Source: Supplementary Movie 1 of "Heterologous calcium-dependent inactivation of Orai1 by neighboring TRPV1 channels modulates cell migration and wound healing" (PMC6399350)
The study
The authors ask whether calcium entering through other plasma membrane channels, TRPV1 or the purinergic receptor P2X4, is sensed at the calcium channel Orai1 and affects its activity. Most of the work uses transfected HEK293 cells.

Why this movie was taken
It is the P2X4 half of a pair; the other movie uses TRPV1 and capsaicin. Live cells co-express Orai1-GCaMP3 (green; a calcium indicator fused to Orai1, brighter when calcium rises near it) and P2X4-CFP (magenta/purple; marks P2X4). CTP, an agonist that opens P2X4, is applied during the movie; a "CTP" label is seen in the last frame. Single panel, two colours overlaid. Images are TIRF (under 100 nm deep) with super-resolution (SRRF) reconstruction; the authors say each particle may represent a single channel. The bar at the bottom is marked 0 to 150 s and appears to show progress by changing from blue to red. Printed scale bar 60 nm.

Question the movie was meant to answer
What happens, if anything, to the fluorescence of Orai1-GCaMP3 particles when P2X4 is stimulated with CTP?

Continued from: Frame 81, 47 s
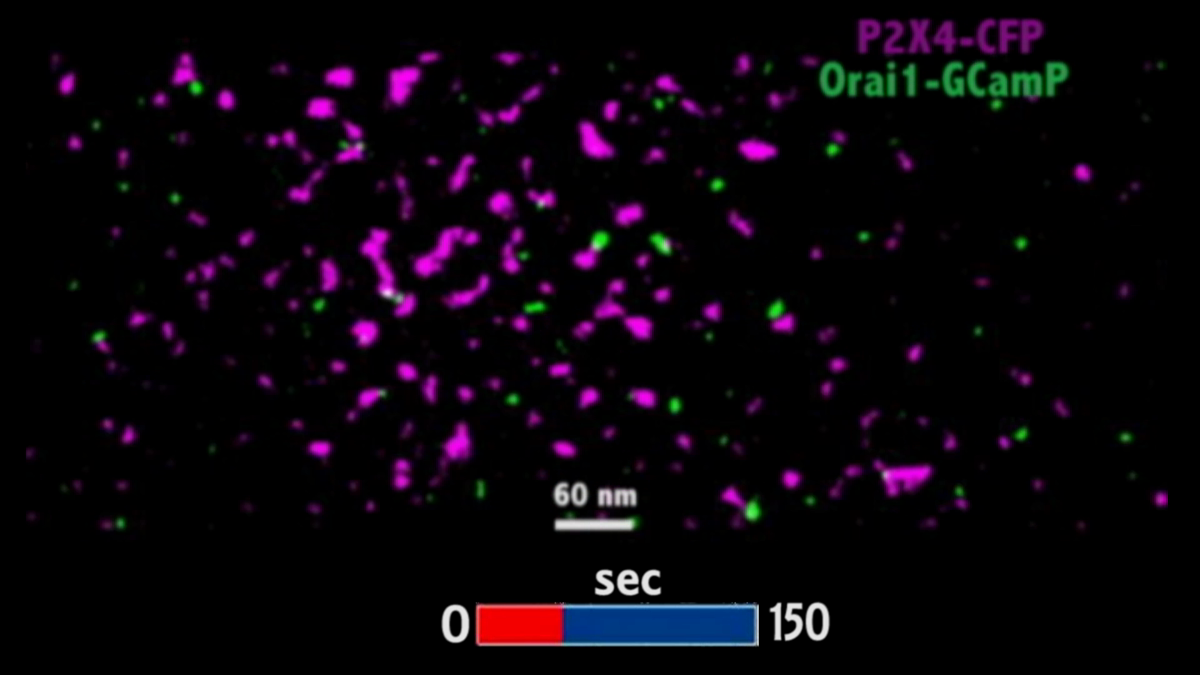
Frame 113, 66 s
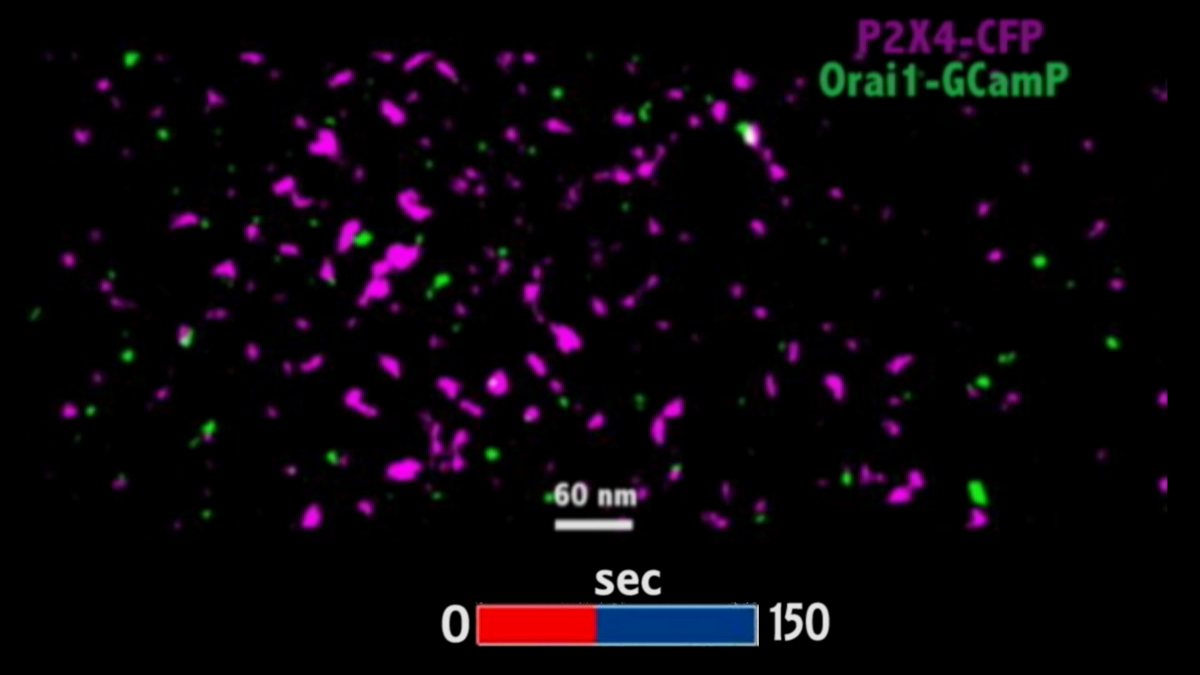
Calcium near Orai1 still looks close to its resting level: no CTP label is present, and Orai1-GCaMP3 flickers without a sustained rise. Updates at 57 s and 64 s show nearly 50 puncta, with about 30 between and after them, so the unstimulated population already swings almost twofold within a few seconds. The excess of bright Orai1 touching P2X4 at 47 s does not hold. By 50 s one strong particle abuts P2X4 in the dense region, but another stands alone in the P2X4-poor membrane, and several isolated ones appear there at 56 s.

Compact, strong overlaps appear at 63 s and are gone by 66 s, when another lies at the end of a P2X4 chain. Such complete overlap could mean very close channels, but its brief appearance gives no evidence of lasting calcium supply.

P2X4 holds its site near the middle of its dense region throughout, as a large cluster at 55 s, smaller pieces at 59-64 s and a larger cluster again at 66 s. It may be a membrane trap or, since P2X4 is constitutively internalised in other cells, an endocytic site. Orai1 sits beside it only intermittently.

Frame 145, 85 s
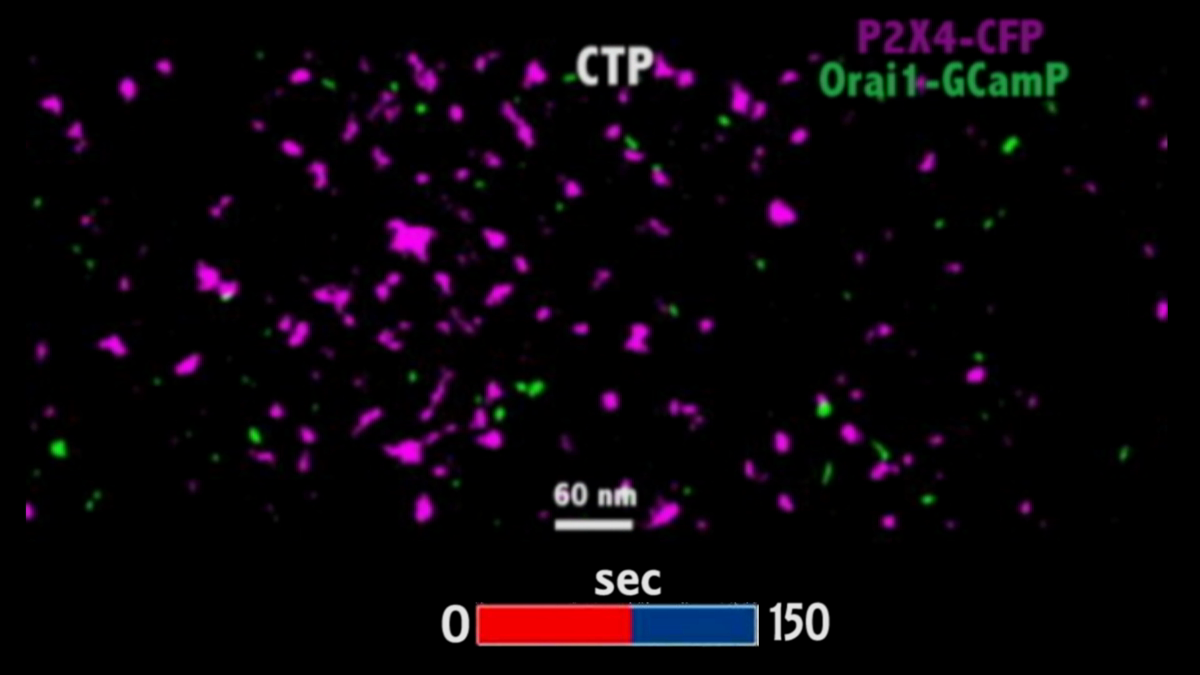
CTP is now on the cell, labelled from 70 s, but the calcium reaching Orai1 has not risen by 85 s. P2X4 gates in milliseconds and GCaMP3 responds within about a second, so strong entry beside Orai1 should show soon after agonist arrives. Instead Orai1-GCaMP3 numbers about 24-32 puncta through 81 s, slightly fewer than just before CTP. A single update at 82-84 s reaches about 46, but swings as large came at 57 s and 64 s without agonist, and the particles are sparse and mostly dim again by 85 s.

Bright Orai1 overlaps P2X4 in the dense region at 72 s and 75-77 s, with weaker contacts at 78-82 s. This is where P2X4 calcium should register first, but similar overlaps came and went before CTP, and the large P2X4 cluster that has re-formed by 85 s has no bright Orai1 on it.

Slow CTP mixing, incomplete agonism (CTP is a partial agonist at human P2X4 and less potent than ATP; PMC11554605), or calcium pumps and buffers confining the signal could all delay or hide a response. The label may mark when CTP was added rather than when it reached the receptors, so this is not yet a negative result.

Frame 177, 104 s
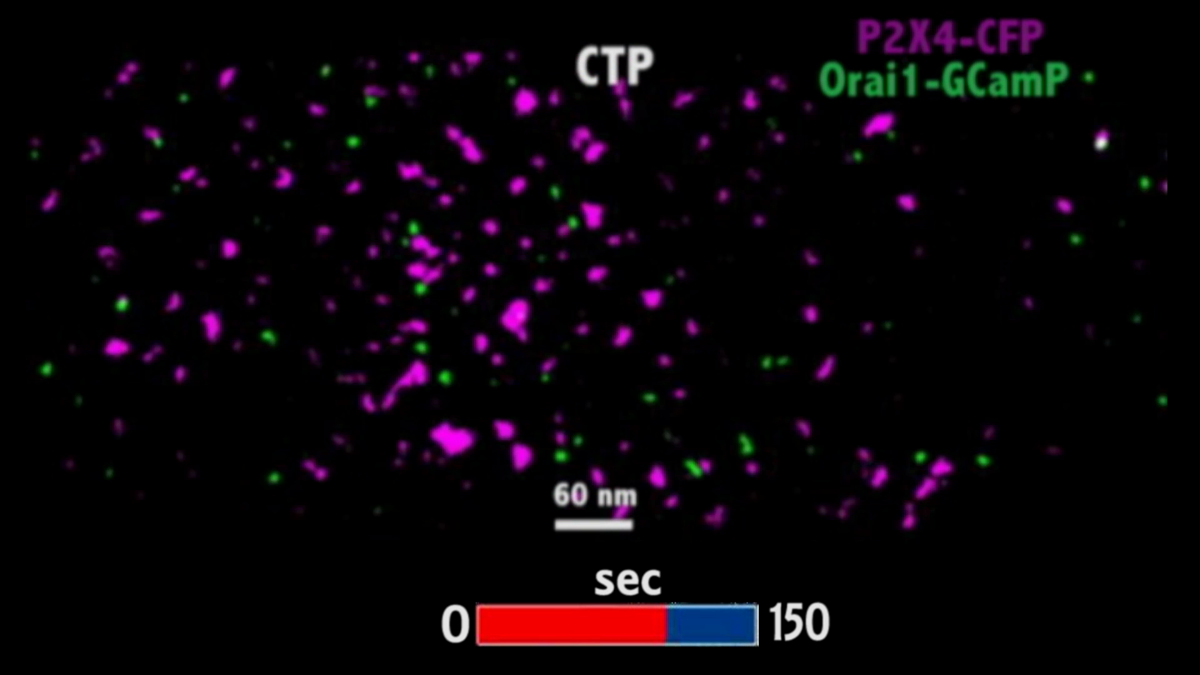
Calcium around Orai1 does not rise under CTP in this stretch. Orai1-GCaMP3 gains a little on the low point at 85 s, with some moderately bright particles at 91-97 s, but at about 25-35 puncta it stays at or below its level in the 40 s before agonist. The companion movie shows what a response looks like: when capsaicin opens TRPV1, the same indicator brightens severalfold over 10-15 s.

If P2X4 were supplying calcium, its neighbours should brighten most. At 97 s two strong Orai1 signals do overlap P2X4 in the dense region, and at 104 s several smaller ones line P2X4 patches there. But Orai1 also brightens well away from P2X4, and the large P2X4 clusters at 94 s and 104 s carry no strong Orai1. These pairings look like the agonist-free background.

P2X4's large cluster of 85 s breaks up by 88 s, and its site in the middle of the dense region then holds less P2X4 than at almost any time before, while clusters form elsewhere. Dispersal or endocytosis could empty it, but P2X4-CFP has been fading across the whole membrane since before CTP, so bleaching contributes.

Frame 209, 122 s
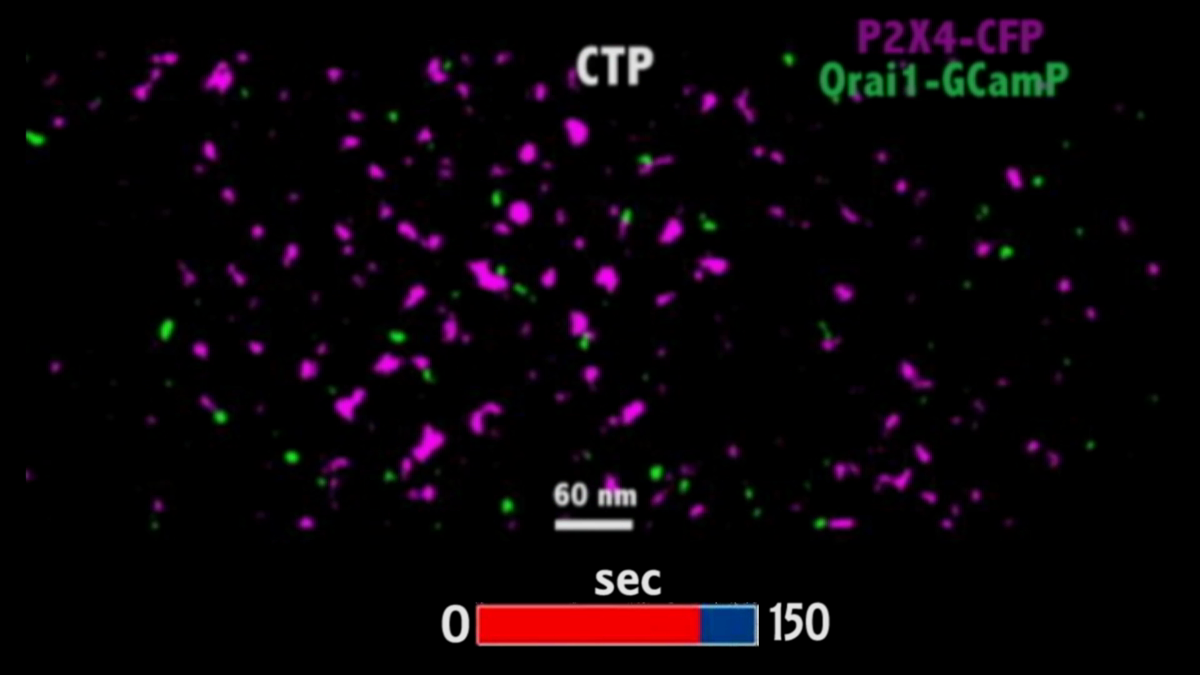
Under CTP, the calcium around Orai1 remains unraised. Moderately bright Orai1-GCaMP3 particles recur through successive redraws to 122 s, but their number stays near 30, slightly below the agonist-free level, and no common jump marks P2X4 opening. An average that flat, after an early fall, also leaves little room for a slow build-up, although continued bleaching could mask a small one.

Strong Orai1 signals coincide with P2X4 in the dense region at 106 s, with smaller overlaps at 110 s, as local P2X4 calcium would predict. By 113 s, however, some of the brightest Orai1 lies in the P2X4-poor membrane, and at 119 s strong signals gather around a small P2X4 group low in that area before dispersing. At 122 s several Orai1 particles touch P2X4 edges, while others are bright alone. Orai1 is found close to P2X4 little more often than nearby random positions would be, and this small excess is no larger than before CTP.

P2X4 may therefore admit too little calcium to register at Orai1, or that calcium may be buffered first. In other cells P2X4 also desensitises during sustained agonist, which could limit the signal.

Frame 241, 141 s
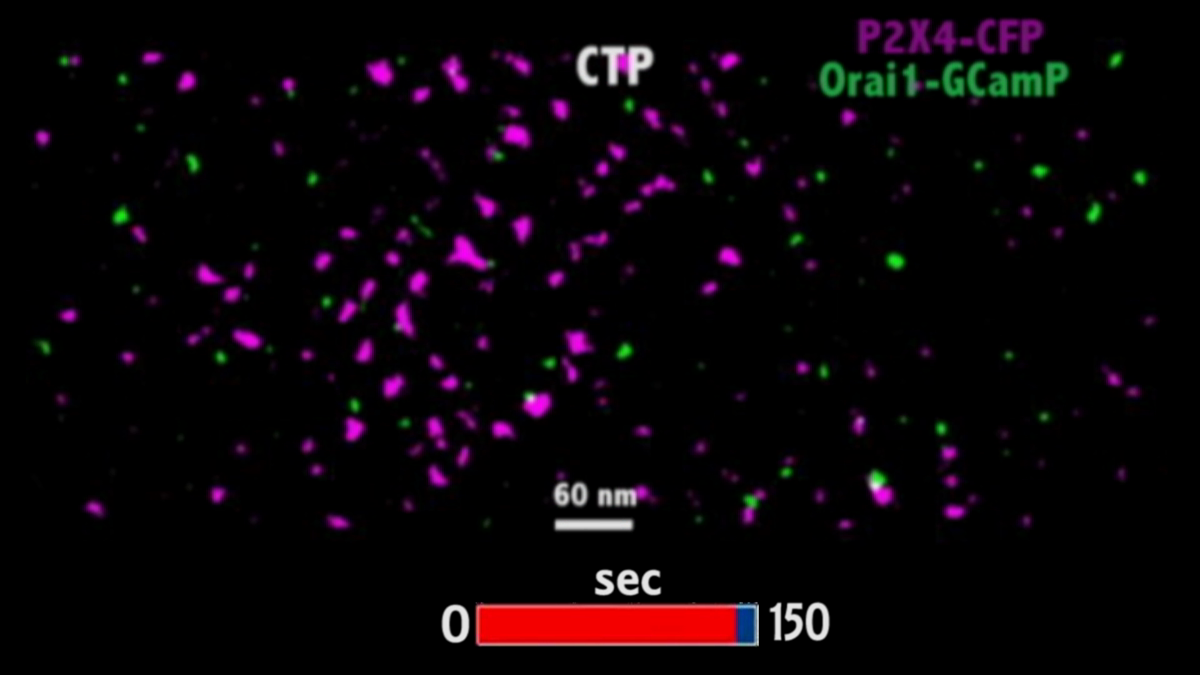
Under CTP, calcium around Orai1 still shows no sustained rise, although P2X4 has had about 70 s to open. Orai1-GCaMP3 brightens in a few spots at 129-135 s, is mostly small and dim at 138 s, when its summed signal is the lowest so far, and has more strong particles again at 141 s. This fall and recovery is the same update-to-update fluctuation seen without agonist.

Strong Orai1 signals overlap P2X4 at 125 s, at the edge of the dense region at 132 s, and at 141 s both in the dense region and in the small group low in the P2X4-poor membrane. Each fades or shifts by the next update, as similar overlaps did before CTP. Meanwhile, bright Orai1 stands alone in the P2X4-poor membrane at 135 s and 141 s, and most P2X4 patches lack a bright partner.

Perhaps P2X4 calcium is buffered before it reaches most Orai1, but weak opening or desensitisation would look the same, because nothing here independently reports P2X4 activity.

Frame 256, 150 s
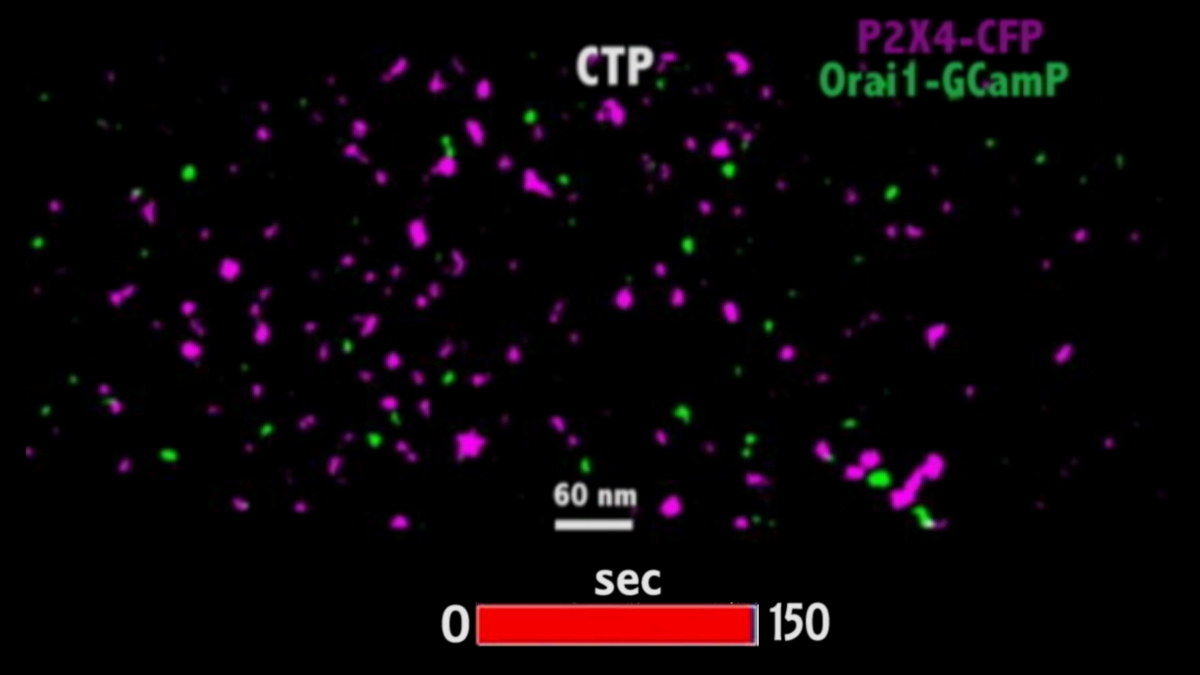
The recording ends under CTP without a lasting, shared calcium rise around Orai1. Orai1-GCaMP3 particles are fewer and mostly dim at 144 s, include more moderately bright ones at 146-148 s, and remain a scattered mixture of about 30 puncta at 150 s, about as many as through most of the CTP period and within the range seen just before agonist.

The clearest local pairing lies low in the P2X4-poor membrane. Small separate P2X4 patches there at 146-148 s are replaced at 150 s by a large, elongated assembly, with one strong Orai1 signal nestled between its parts and another overlapping its end. Calcium from open P2X4 could light these neighbours, but this is a single update, and the large star-shaped P2X4 cluster in the dense region has no bright Orai1.

Orai1 has returned to this spot since the first seconds, well before CTP: in about 60% of updates before agonist, against about 25% for equal areas elsewhere. Because P2X4 is sparse around it, chance crowding explains this poorly, and a shared membrane neighbourhood, or membrane lying closer to the glass, is plausible. A small average rise in GCaMP3 remains possible, but would need intensity measured across many particles and cells. Any effect on Orai1's own activity needs separate measurement.

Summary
P2X4 opens when it binds nucleotide and admits calcium. GCaMP3 on Orai1 reports calcium reaching Orai1, whatever its source, but not Orai1's own activity. Before CTP (0 to 70 s), Orai1 formed scattered puncta that were redrawn about every 2 s. They fell from about 60 at the start to about 30 by 32 s, probably through bleaching or dark-state switching, then fluctuated around 35, with brief peaks near 50 at 57 and 64 s. P2X4 stayed regionally concentrated, with lasting sites whose clusters changed shape, and faded slowly throughout. Some Orai1 overlapped P2X4, strongly at 42 s, but these pairings disappeared within seconds and equally bright Orai1 stood alone.

The CTP label appeared at 70 s. Orai1 then averaged about 30 puncta to the end, with one single-update burst at 82-84 s and a low point at 138 s. At 150 s two strong Orai1 signals sat within or against a large P2X4 assembly low in the P2X4-poor membrane. No calcium response could be told from baseline variation. By the end P2X4 in its dense region consisted mainly of smaller, separate patches.

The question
Orai1-GCaMP3 did not brighten when P2X4 was stimulated with CTP. Summed Orai1 signal was slightly lower after CTP than in the 40 s before it, with no step at 70 s and no later build-up (compare 42, 85, 104 and 150 s). Orai1 close to P2X4 did not become more common or brighter either. The companion TRPV1 movie is the positive control: there Orai1-GCaMP3 fades early too, to about a quarter, but rises about sevenfold around capsaicin addition, so bleaching does not prevent a response from being seen. A small rise could still be hidden, because SRRF reconstructions can lack signal linearity (PMC10703683), and nothing here shows independently that CTP opened P2X4. Raw intensities from many cells, no-agonist controls and a separate P2X4 calcium signal would settle that. No frame shows whether Orai1 activity changed.

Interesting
1. Orai1 repeatedly returns to a small area low in the P2X4-poor membrane, where P2X4 also gathers (0, 24, 34, 64, 97, 119, 150 s). Before CTP Orai1 was there in about 60% of updates, against about 25% for equal areas elsewhere. This could be a shared membrane domain, an ER-plasma membrane contact or closer adhesion to the glass. Confidence is moderate for recurrence, low for cause. Test with an ER-contact marker, a membrane dye and single-molecule tracking.

2. P2X4 holds two lasting sites, in the middle of its dense region (every update to 85 s) and just below it. The middle site thins after about 87 s more than the field does, while the lower one keeps its enrichment. A membrane trap or endocytic site could explain them; closer adhesion is an alternative. Confidence is high for the sites, low for cause and for any link to CTP. Image clathrin and a membrane marker together, then block endocytosis.

3. P2X4-CFP signal falls steadily to about 55% of its start by 150 s, beginning well before CTP and without a change at 70 s. Bleaching or focus drift therefore explains it better than agonist-driven internalisation. Confidence is moderate. Compare surface-labelled P2X4 with and without CTP, including an endocytosis-deficient mutant.

